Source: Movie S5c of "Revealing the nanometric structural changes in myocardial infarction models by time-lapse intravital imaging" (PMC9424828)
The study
The authors image contracting hearts of living mice through a chest opening, using two-photon microscopy with a tissue stabilizer and ECG-synchronised acquisition, to examine sarcomeres, T-tubules and nuclei of cardiomyocytes in healthy mice and in a myocardial infarction model.

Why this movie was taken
It belongs to the set on nuclei in healthy mice. Nuclei were labelled with Hoechst, injected into the tail vein. The frames appear to show nuclei as computer-rendered yellow surfaces (yellow is a display colour), in a row of five numbered slots; what the numbers stand for is not stated, and a slot can be empty. Scale bar 5 µm. The printed time label reads 0.000 sec in the first frame and 4.000 sec in the last; whether this is calibrated real time, and the frame interval, are not stated.

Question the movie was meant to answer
What does the shape of cardiomyocyte nuclei do, if anything, during the heart's contraction cycles?

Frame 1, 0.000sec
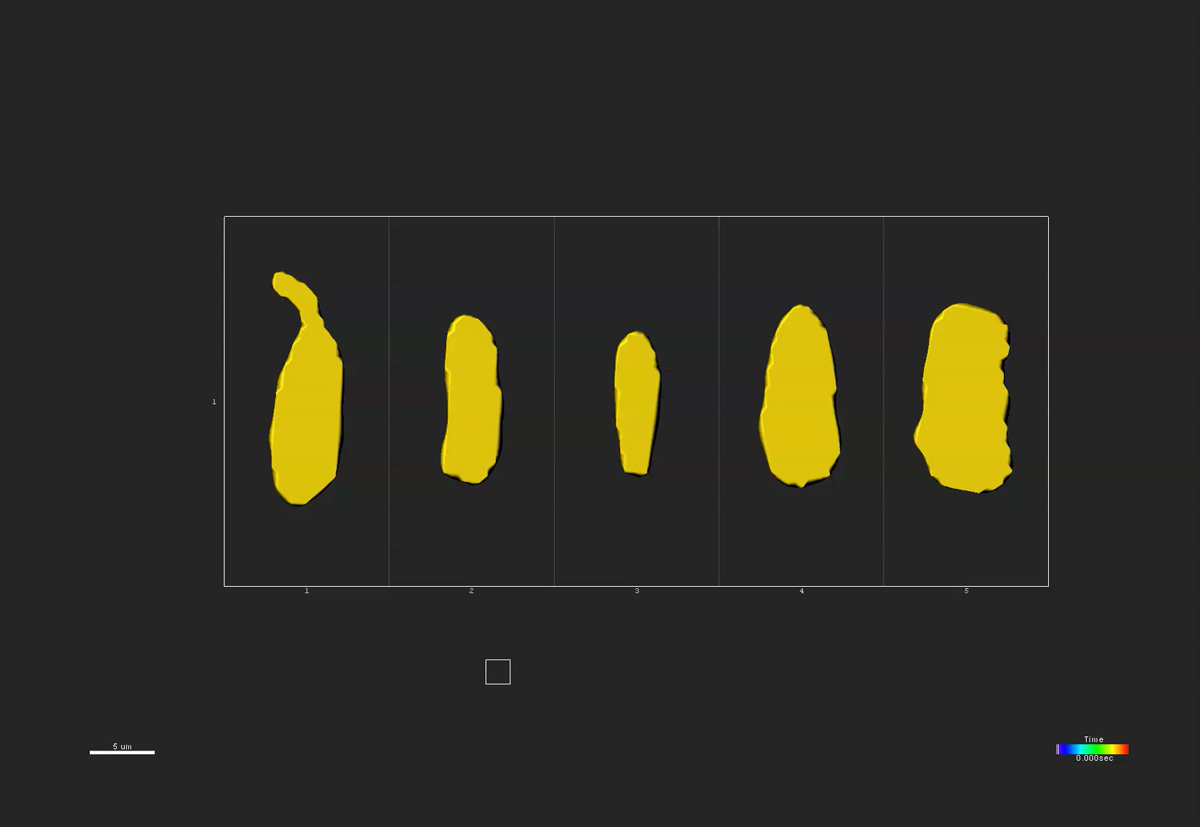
These are Hoechst-stained nuclei from a living, beating mouse heart, each rebuilt as a surface around its DNA signal. A ventricular cardiomyocyte packs its nucleus, often two in adult mice, between contracting myofibrils. Calcium released at each beat shortens the sarcomeres, and the cell shortens and thickens. In isolated adult cardiomyocytes, an 11% sarcomere shortening compresses nuclear length by about 7% while the nucleus widens, and this coupling largely survives loss of the LINC complex (PMC11212868); lamin A/C helps to resist the strain. A compliant nucleus should therefore shorten and widen in systole and recover in diastole; a stiff or poorly coupled one should hold its shape. The movie tests which happens in the intact heart.

At time zero all five nuclear bodies are elongated, about 11–15 µm long and 3.5–7.5 µm wide, and the companion recording of the same field shows their long axes lying along the muscle fibres. The third is slender and the fifth broad, which could reflect real variation, viewing angle or cell type, since Hoechst also stains fibroblasts and endothelial cells. The curved extension on the first is probably a neighbouring nucleus or stray signal joined by the surface fitting, and the jagged edge of the fifth may be residual motion. One frame cannot reveal the cardiac phase or any strain; it supplies the reference shapes.

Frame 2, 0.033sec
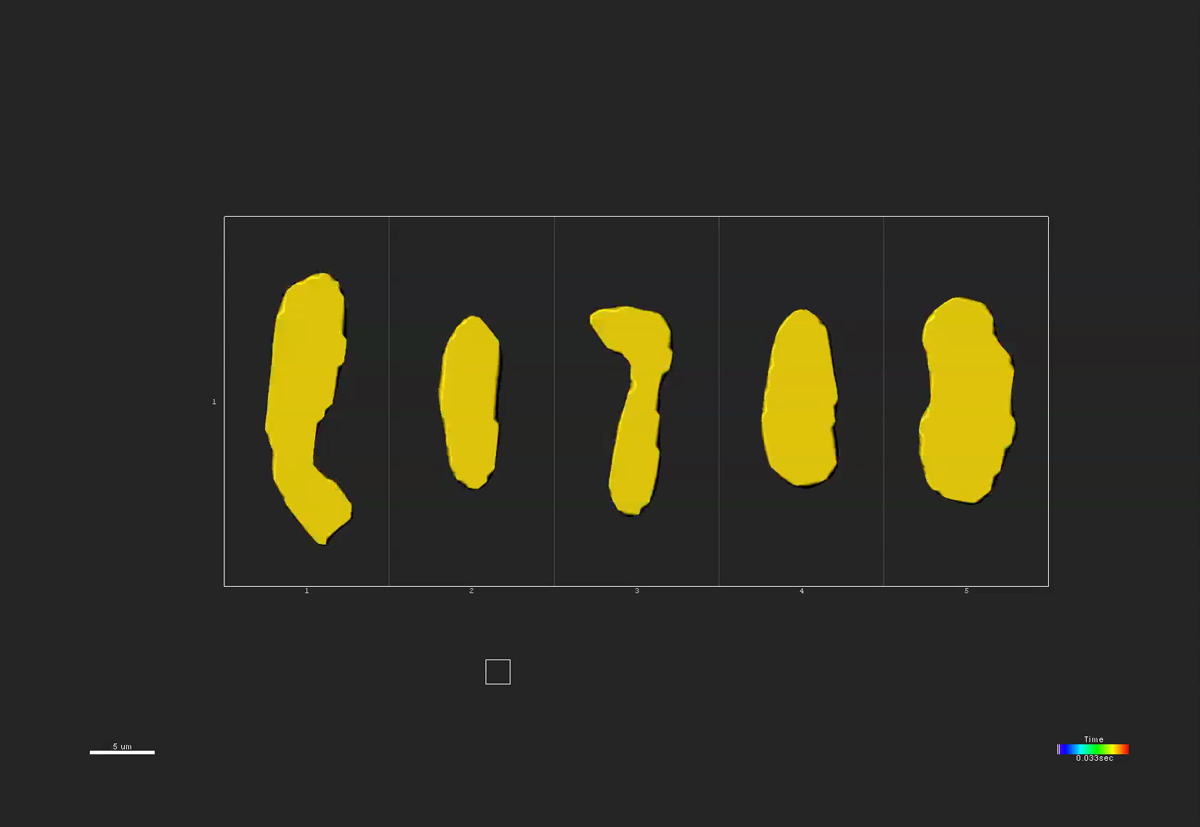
The nuclei show no shared shortening and widening of the kind systolic compression would produce. The second and fourth stay about 13–14 µm long and 4.5–6 µm wide, with differences of roughly half a micrometre or less, comparable to the roughness of their outlines. A nuclear strain of the size seen in isolated cardiomyocytes would shorten them by about 0.9 µm, so a smaller one could hide here, and this pair of frames may also fall at similar cardiac phases. The fifth lengthens by about 1 µm at nearly constant width, too little to call strain while its edge remains irregular.

The first and third change too much for elastic deformation: the first's thin extension gives way to a thick bent lobe, while the third goes from about 11 to 16 µm and gains a hooked head. A nucleus is unlikely to add that much outline in 33 ms, if the clock is real time. The companion recording shows that these are still the same two nuclei, and that the first's lobe sits at the same end as its extension; the apparent change of end comes from how the surface is turned for display. Heartbeat motion more likely brings neighbouring DNA signal close enough for the fitting to merge it, or smears the scan.

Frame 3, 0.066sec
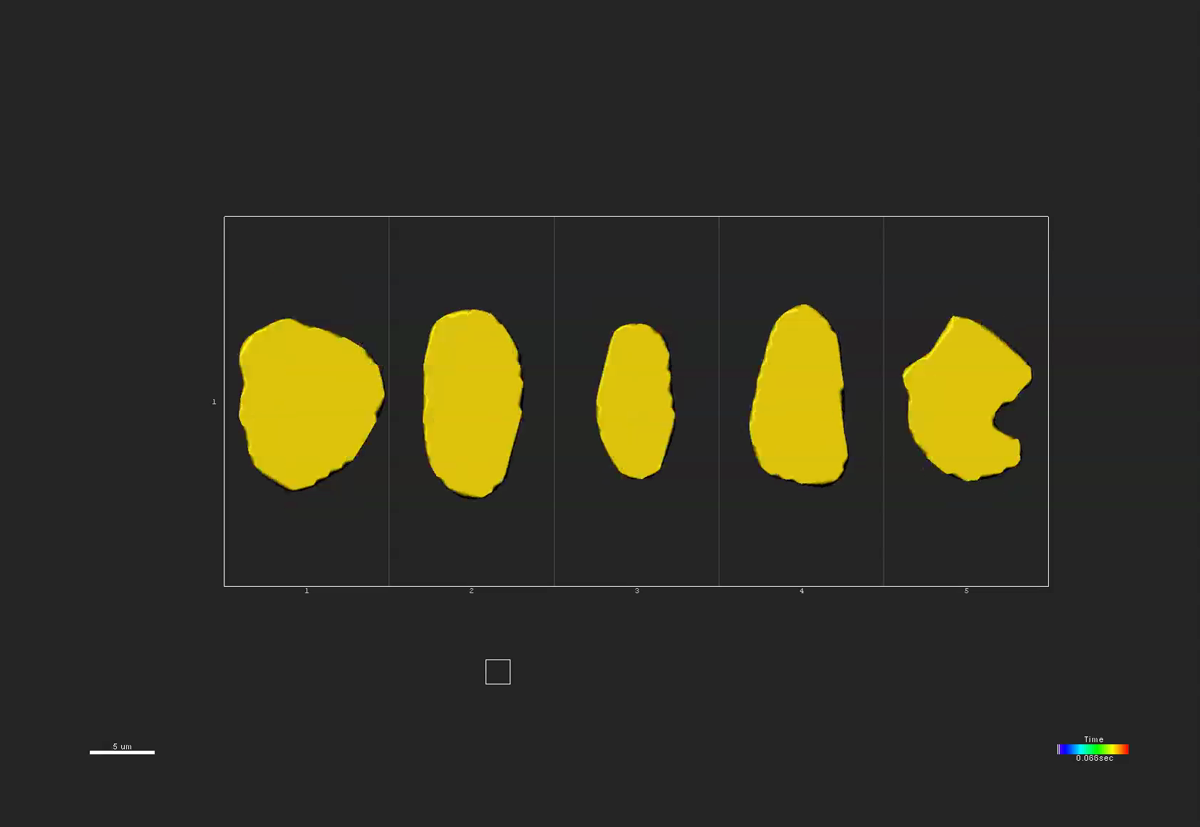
All five outlines become broader, but the nuclei do not shorten together, so this is not the simple squeeze expected if they followed the sarcomeres in systole. The second widens from about 4.6 to 7.7 µm and the fourth from about 6 to 7.6 µm, yet both also lengthen slightly. The tissue around them is drawn out in the same direction. In the companion recording of this field, the distance between the first and fourth nuclei grows across the fibres from about 78 to 139 µm while staying near 110 µm along them, and untracked nuclei look wider too. A change of optical section alone cannot move nuclei apart. Wall motion along the slow direction of the scan, which stretches the image, is the likeliest main cause, since a real doubling of tissue width in one step is implausible; focus change, cell thickening or wall twist may add to it.

The third loses its hooked head and returns to a 12 µm ellipse, supporting the merged-signal explanation. The first becomes rounded, about 13 by 11 µm, and the fifth shortens and gains a deep notch. The companion recording shows that the slots still hold the same nuclei, so motion distortion and faulty fitting are better explanations of these abrupt, dissimilar changes than real deformation.

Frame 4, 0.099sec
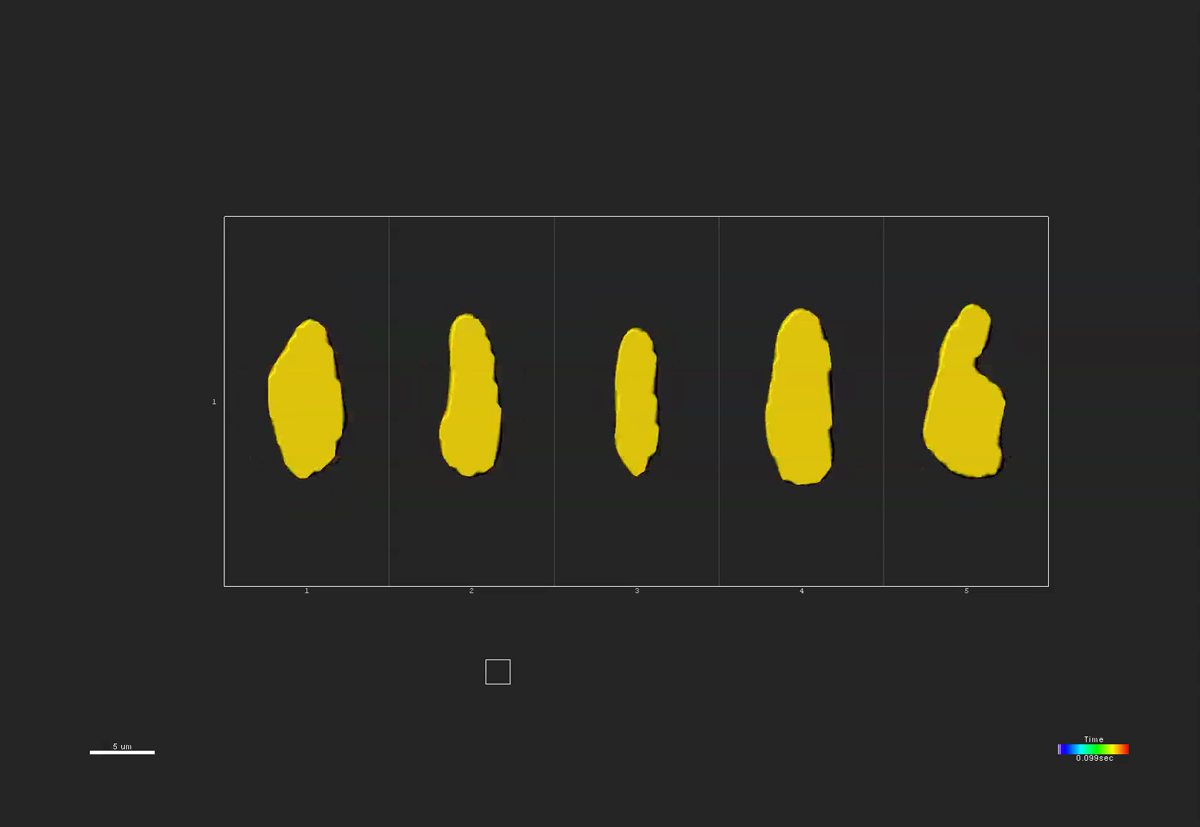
All five nuclei narrow together and return close to their starting widths, so the broadening was a brief, shared excursion. The first drops from about 11 to 6 µm wide, the second from 7.7 to 4.8, the third from 6 to 3.4 and the fourth from 7.6 to 5.2. Such synchrony makes independent fitting errors unlikely and points to a common cause, probably one phase of the heartbeat. Lasting a single frame, it would suit a mouse contraction if the clock is real time.

Elastic recoil in diastole should lengthen nuclei as they narrow, yet the first four become slightly shorter. Water cannot plausibly leave a nucleus fast enough to explain the lost area. In the companion recording, the distance across the fibres between the first and fourth nuclei falls at the same moment from about 139 to 80 µm, so tissue and nuclei lose the same stretch. Wall motion during the scan therefore fits better than squeezing or a focus shift alone; a smaller true strain could be hidden within it. The fifth does lengthen slightly, but its notch has moved, so its outline remains unreliable.

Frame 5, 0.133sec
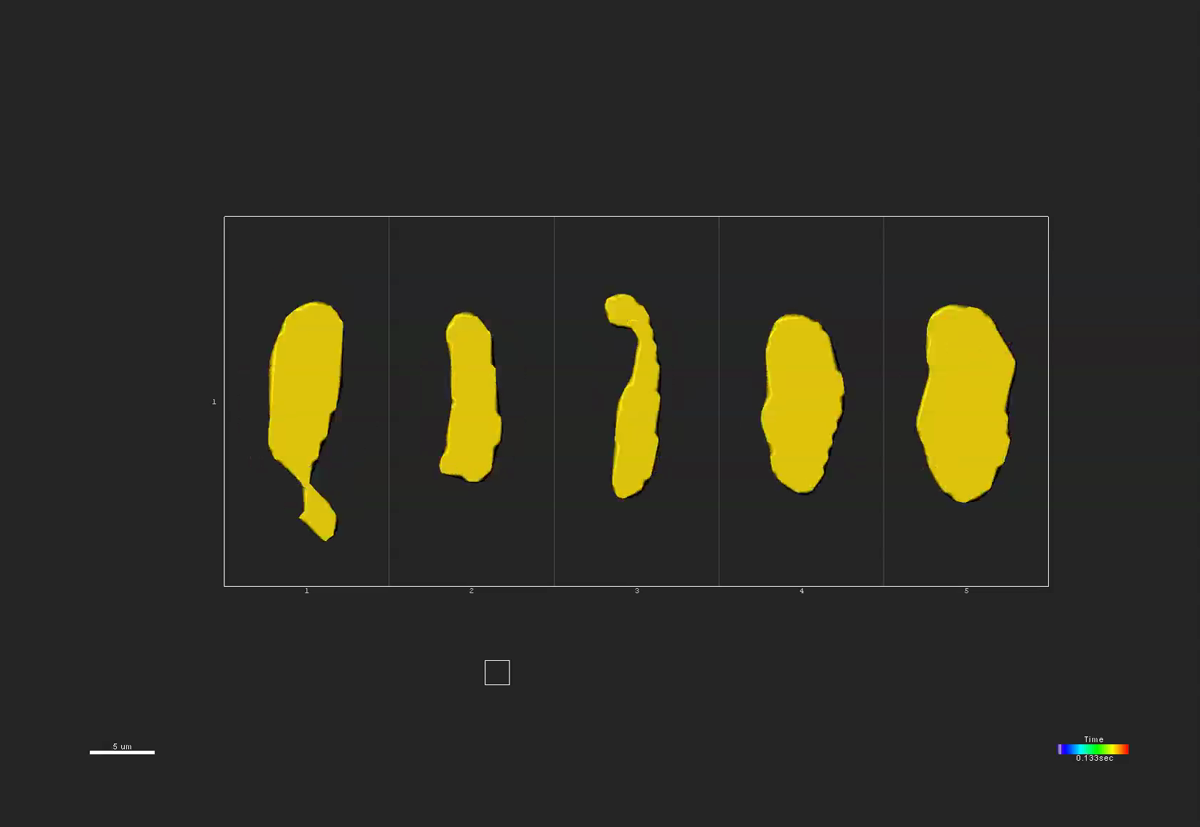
The nuclei come back to nearly the forms they had at time zero, which completes one cycle of 133 ms. The first again carries a thin tail and is about 18 µm long with it, the second is about 13 by 4.8 µm, the fourth about 14 by 6.4 µm and the fifth about 15 by 7.5 µm, each close to its starting size. If the clock is real time, 133 ms is about 450 beats per minute, plausible for a mouse heart. The return argues that whatever reshapes the outlines is reversible within a beat, though a nucleus that hardly deforms would look the same. The fourth widens from about 5.2 to 6.4 µm at nearly constant length and the fifth gains in both directions and loses its notch, which is recovery after the disturbed frame rather than a new strain.

The first's tail points the other way in its slot, but in the companion recording it extends from the same end of the nucleus, so only the display has turned. The third regains a hooked head like the one at 0.033 sec, one step early in the cycle, while its main body stays about 3.3 µm wide. Wall motion probably brings the same neighbouring DNA signal into the fit, but not at exactly the same step. One repeat cannot establish a cycle.

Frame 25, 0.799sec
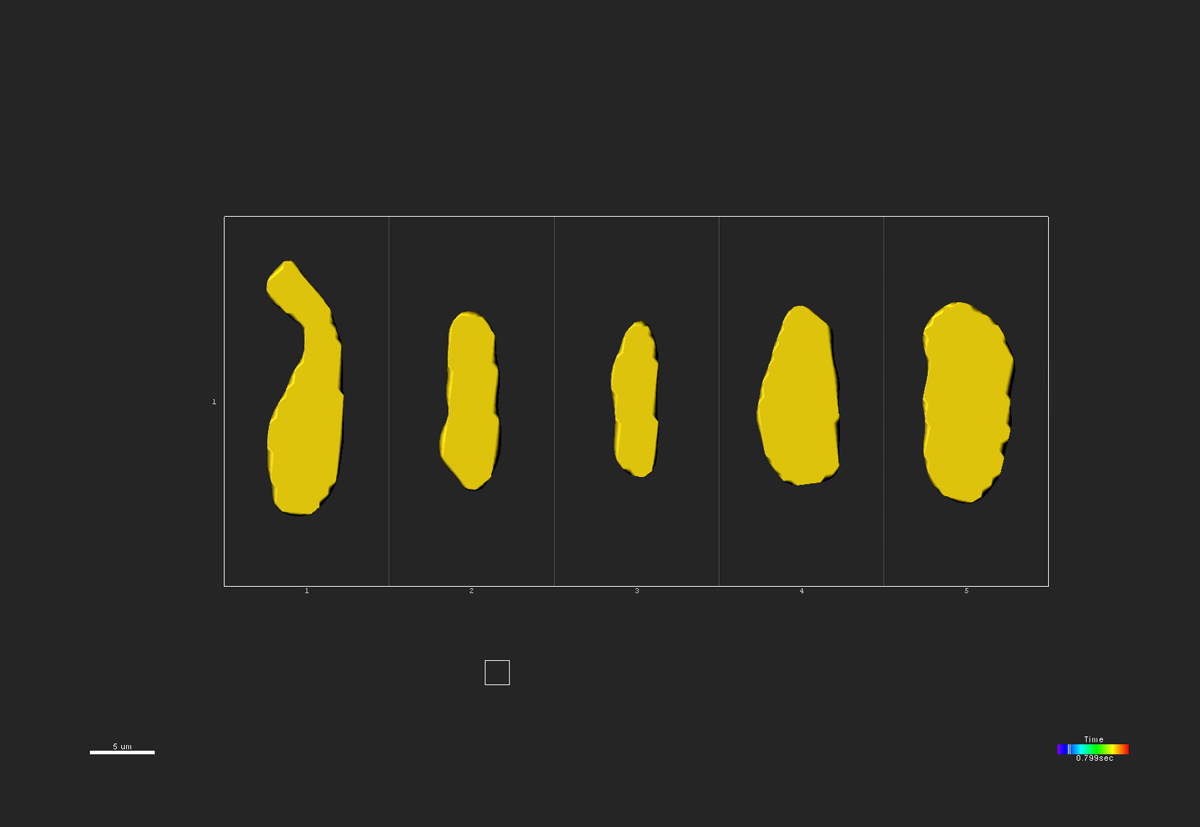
The nuclei keep their basic form through repeated loading, with no lasting shortening or widening after five more cycles. The second is about 13.6 by 4.5 µm and the fourth 13.8 by 6.3 µm, each within roughly 0.6 µm of 0.133 sec, as expected if the lamina and chromatin deform little or recover elastically. Other work credits lamin A/C with this resistance; the movie does not test it.

The shared broadening returned on every fourth frame, at 0.199, 0.333, 0.466, 0.600 and 0.733 sec by the printed clock. The first nucleus reached about 11–12 µm wide and the second about 8 µm each time, and both narrowed within one 33 ms step, much as at 0.066 sec. A fixed 133 ms rhythm strengthens a heartbeat-linked cause, and the companion recording shows the surrounding tissue drawn out across the fibres at the same steps, so a stretched image fits better than true strain. The third's hook comes and goes in the two steps before broadening, appearing in the early cycles and missing from some later ones, while the first's extension returns in most cycles at the same end of the nucleus. Both are probably neighbouring signal merged near particular phases of the motion.

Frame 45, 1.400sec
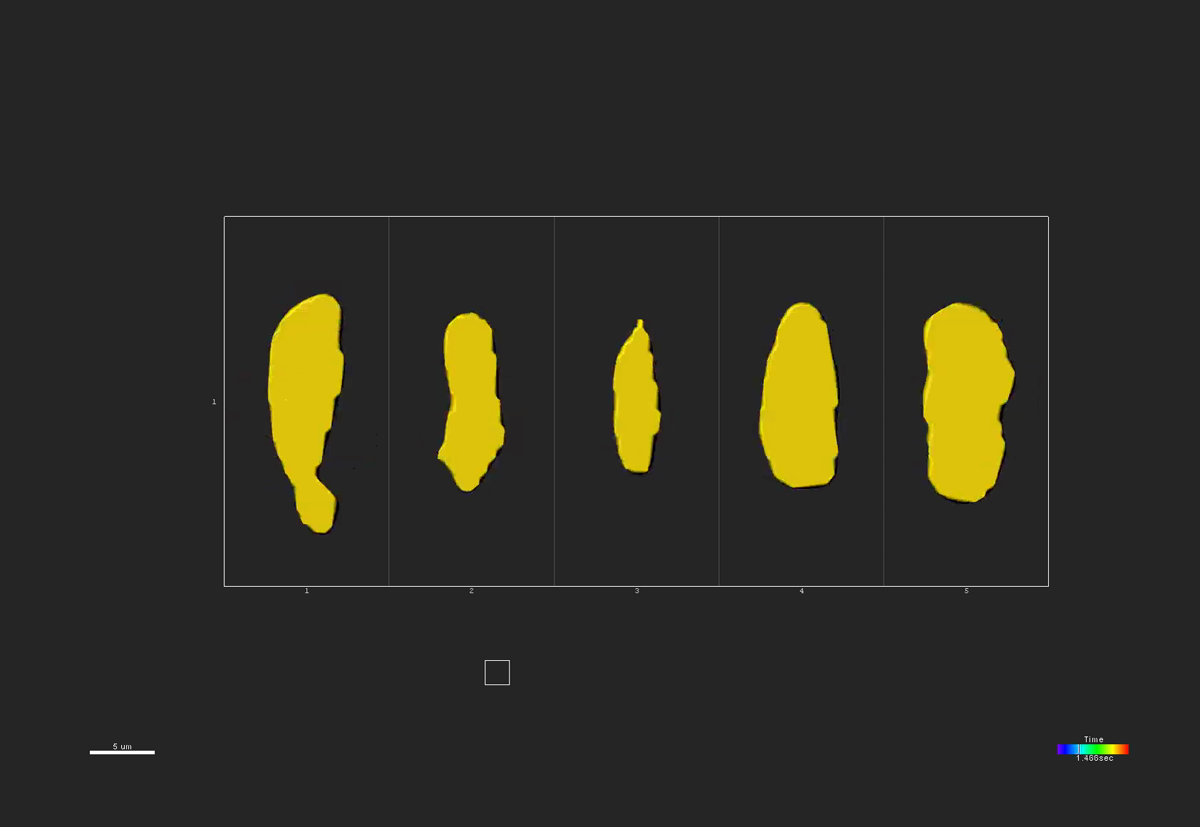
The nuclei keep returning to much the same resting form, so repeated loading leaves no measurable lasting strain. By the printed clock, about 1.466 sec, the fourth is about 14.3 by 6.1 µm, the fifth 15.3 by 7.1 µm and the slender third 3.7 µm wide, all within roughly half a micrometre of 0.799 sec. This fits elastic recovery, but also nuclei that barely deform.

The shared broadening recurred on every fourth frame, at 0.866, 1.000, 1.133, 1.266 and 1.399 sec. The first reached about 11–12 µm wide, the second about 8 and the third nearly 6, narrowing within one 33 ms step each time. The 133 ms interval fits single mouse heartbeats if the clock is real time, and no slower rhythm of the kind a ventilator would add is visible in these sizes. The second and third lengthen as they widen, which again argues against simple systolic squeezing. The first's extension appears at either end of its slot, but the companion recording places it at one end of the nucleus throughout, so the alternation is display orientation.

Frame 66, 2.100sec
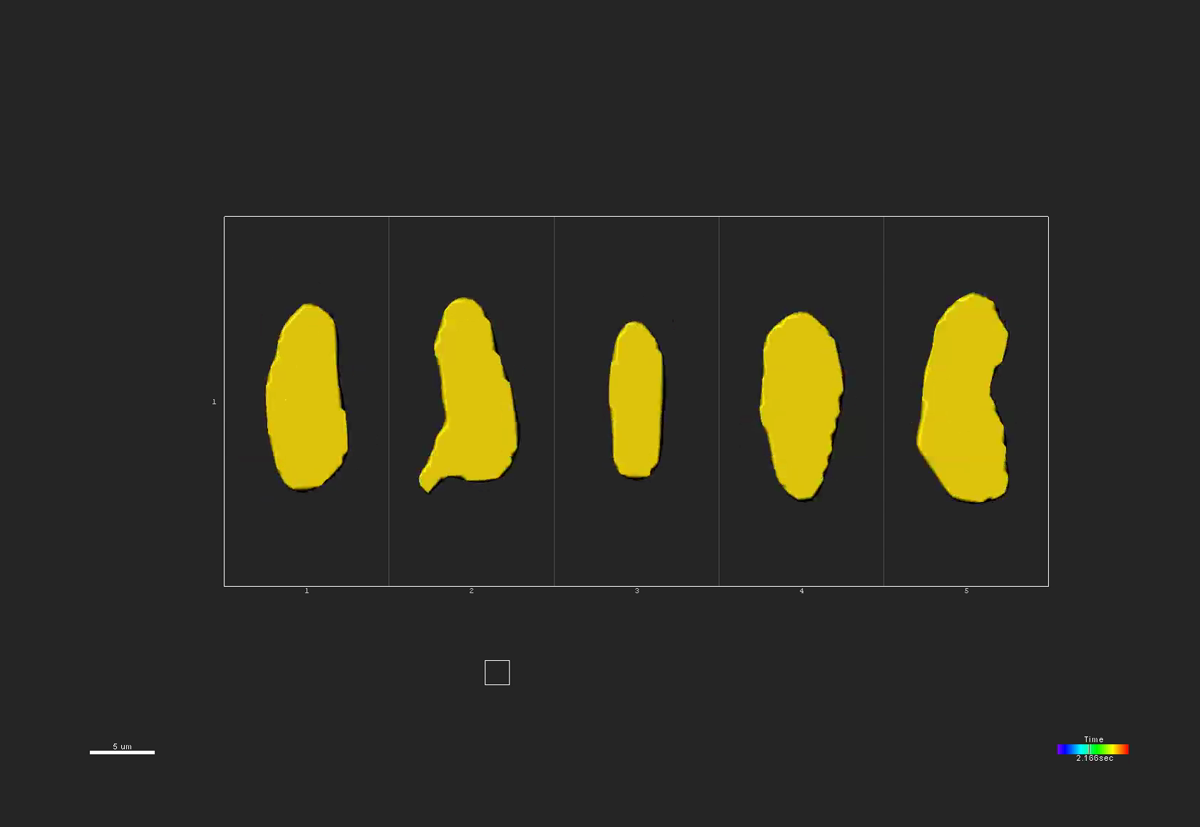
The nuclei go through four more regular cycles, broadening at 1.533, 1.666, 1.800 and 1.933 sec, and then the wall is displaced and the sequence breaks. In the companion recording, from 2.066 sec the tracked nuclei lie about 50–60 µm from where they normally sit at the same phases, a shift far larger than a nucleus. The broadening still comes at 2.066 sec: the fourth widens from about 6 to 9 µm but shortens by only half a micrometre, while the second widens and lengthens. An elastic nucleus squeezed by its sarcomeres should not do both.

The fifth then shrinks to a 4 by 6 µm fragment and regrows within about 66 ms, which fits wall motion spoiling its detection, or carrying DNA out of the optical section, better than true shrinkage. At 2.166 sec by the printed clock the third is about 12 by 4 µm and the fourth 14 by 6.7 µm, close to 1.466 sec, so no lasting strain is clear. The first, however, lacks the long extension usual at this phase, and the second is wider at its spurred end, probably from merged neighbouring signal. One such shift could be a breath, a body movement or an irregular beat; the movie does not say which.

